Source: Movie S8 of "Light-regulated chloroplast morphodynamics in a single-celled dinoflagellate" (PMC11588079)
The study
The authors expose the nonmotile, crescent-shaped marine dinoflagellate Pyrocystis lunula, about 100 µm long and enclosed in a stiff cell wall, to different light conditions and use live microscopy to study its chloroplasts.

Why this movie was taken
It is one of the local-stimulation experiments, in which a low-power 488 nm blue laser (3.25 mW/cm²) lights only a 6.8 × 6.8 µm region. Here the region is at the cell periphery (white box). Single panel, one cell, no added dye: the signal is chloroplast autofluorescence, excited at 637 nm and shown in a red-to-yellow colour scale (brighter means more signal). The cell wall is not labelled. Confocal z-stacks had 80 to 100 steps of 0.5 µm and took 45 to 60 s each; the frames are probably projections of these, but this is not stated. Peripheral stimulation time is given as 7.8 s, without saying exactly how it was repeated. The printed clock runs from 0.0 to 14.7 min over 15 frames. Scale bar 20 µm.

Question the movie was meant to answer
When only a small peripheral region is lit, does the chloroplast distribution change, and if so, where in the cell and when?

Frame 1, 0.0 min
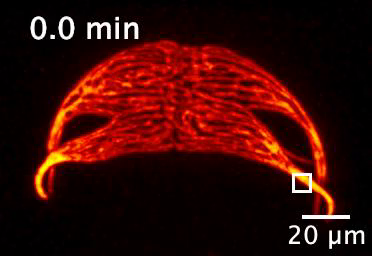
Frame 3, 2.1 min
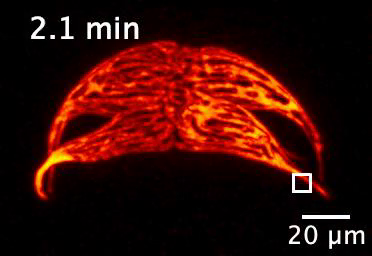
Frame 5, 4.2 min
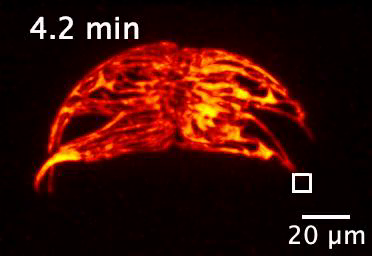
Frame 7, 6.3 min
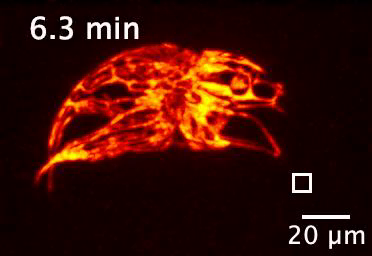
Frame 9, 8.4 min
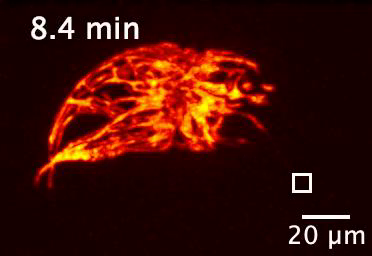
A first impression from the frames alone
The cell responds as two half-units, with a step in response at a seam already present before stimulation. Seen: a narrow transverse discontinuity in strand pattern already lies at mid-cell at 0.0 min. From 2.1 to 4.2 min strands on the stimulated side are thick and bright right up to it, while strands a few µm across it remain thin and dim. Both halves later converge on this zone. A smoothly decaying signal or scattered light would predict a gradient, not a step. Inference: the seam may be a boundary between two plastid networks, an anchoring zone, or nuclear-associated cytoplasm that weakens transmission. Known from the background: the cell is single and not divided by a wall.

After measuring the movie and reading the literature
Lit half brightens to mid-cell; both halves move
In one crescent-shaped alga lit near one tip, the chloroplast strands of that half brightened almost up to a line already present at mid-cell, yet the other half was pulling inward about a minute later, so the line looks more like the still point of contraction than a barrier, though no test of a barrier was possible.

When the tip of one arm is lit, this Pyrocystis cell looks divided at its waist. A dim, uneven line crosses mid-cell in the first frame. From 2.1 to 4.2 min strands on the lit side are bright almost up to it, and those just beyond are near baseline. The gain beside the line is about six times larger on the lit side at 2.1 min, four times at 3.2 and 1.3 times at 7.4 min. At 3.2 and 4.2 min the full-height profile is steeper than a line or parabola allows, and the transition sits 5 to 9 µm to the lit side of the line at 3.2 min. At 1.1 min there is no step, and along the upper edge the bright zone advances toward the waist. This is one cell; the other cell given a peripheral spot, S9, shows no such step in either of two stimuli.

The idea of a weak link at the waist was not tested: the spot was never moved across it, and no movie opened lacks blue light. Motion speaks mostly against it. The unlit half moves inward between 1.1 and 2.1 min, more slowly than the lit half, and speed passes through zero at the waist (method check). In S9 the far arm moves as fast as the lit one after the first spot, but hardly at all after the second, when it has already contracted. A still centre appears in three of four other movies. I favour unequal contraction toward that centre, at about 55 %. That the centre is the nuclear core is an assumption.

This account is incomplete. Up to 3.2 min inflow predicts 80 of 101 units of brightening beside the waist in the unlit half, but only 219 of 472 in the lit half; later the lit half falls short of the prediction. In the first interval the lit half gains 17 % in total and the unlit half none. Followed along the strands, the rise is smaller and spread over 20 to 30 µm. Thickening strands in a maximum projection, or a fluorescence change, could do this.

The paper draws its dividing line at this waist and reports a strong lit half and a weak, transient, fast far half, with slow motion in the core. In its Fig 4C the far half seems to shrink slightly before time zero, so some of that motion may not come from the spot. It does not discuss a step, and I found none elsewhere.

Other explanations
1. Signal graded with distance, plus threshold, no boundary, about 25 %. For: no step at frame 2; top-band front moving toward the seam; first-minute change spread over 20-30 µm. Against: lit side nearly flat over x 190-250 at 2.1 min, then a short fall. Untested: moving the spot.

2. The seam weakens transmission (first reader's version), about 12 %. For: sharp transition at frames 4-5; early rise mostly on the lit side; far arm nearly still in the second S9 stimulus. Against: far half inward at 0.7-1.1 µm per interval in frames 2-3 of S8; far arm as fast as the lit arm in the first S9 stimulus. Caution: without an imaging-only control, and with the unlit-half area in Fig 4C already falling between about -1 and 0 min (read by eye), some far motion may not come from the spot.

3. Two disconnected plastid networks, about 4 %. Untested; not resolvable in these projections.

4. Artefact of display, focus, drift or saturation, about 4 %. Against: opposite motion of the halves; unlit half unchanged while the other brightens; at most 139 analysed pixels near the top of the scale; null pair of frames 13-14 gives tracked ratios 0.98-1.01. Background moves 6 to 1 and later up to 23 and was subtracted; the first shift can account for roughly 60 of the 391 units of lit-half rise.

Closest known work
Nearest, opened: PMC11588079 (source). Same: this cell, halves split at the same line, stronger lit half, weak transient far half, slow core. Left as new: a brightness profile that steepens 5-9 µm to the lit side of the seam, and a first-minute rise that inflow does not explain, both in one cell.
Opened, passages: PMC7084563 (P. lunula review): daily exchange of scintillons and chloroplasts between centre and edge; no local stimulation or mid-cell boundary.
Listing only: PMC7704053 (model of organelles as barriers to diffusing signals; other cells); PMC5640205 (Chara, patterned photosynthesis along a cell; other system).
Searches 22-24, 27-29, 35, 36, 38 listed no paper on a mid-cell step. Heimann et al. 2009, cited by the source, was not opened; the search covers open papers only.

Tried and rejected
- Step in motion at the seam: not seen; speed passes through zero.
- Step present from 1.1 min over the full height: not supported.
- Brightening as inflow alone: accounts for about 80 % of the unlit near-seam rise to frame 4 but under half of the lit one.
- Step in S9: not seen; signal mostly falls on both sides. S9 differs in time step, display and a retracted upper arm at the start, so weak evidence.
- Strain by 8 µm block: too noisy to test a strain step.
- Rescaling, saturation, drift: do not explain it.
Could not be run: imaging-only control, spot stepped across the seam, many cells, nuclear or cytoskeletal label, photobleaching across the seam.

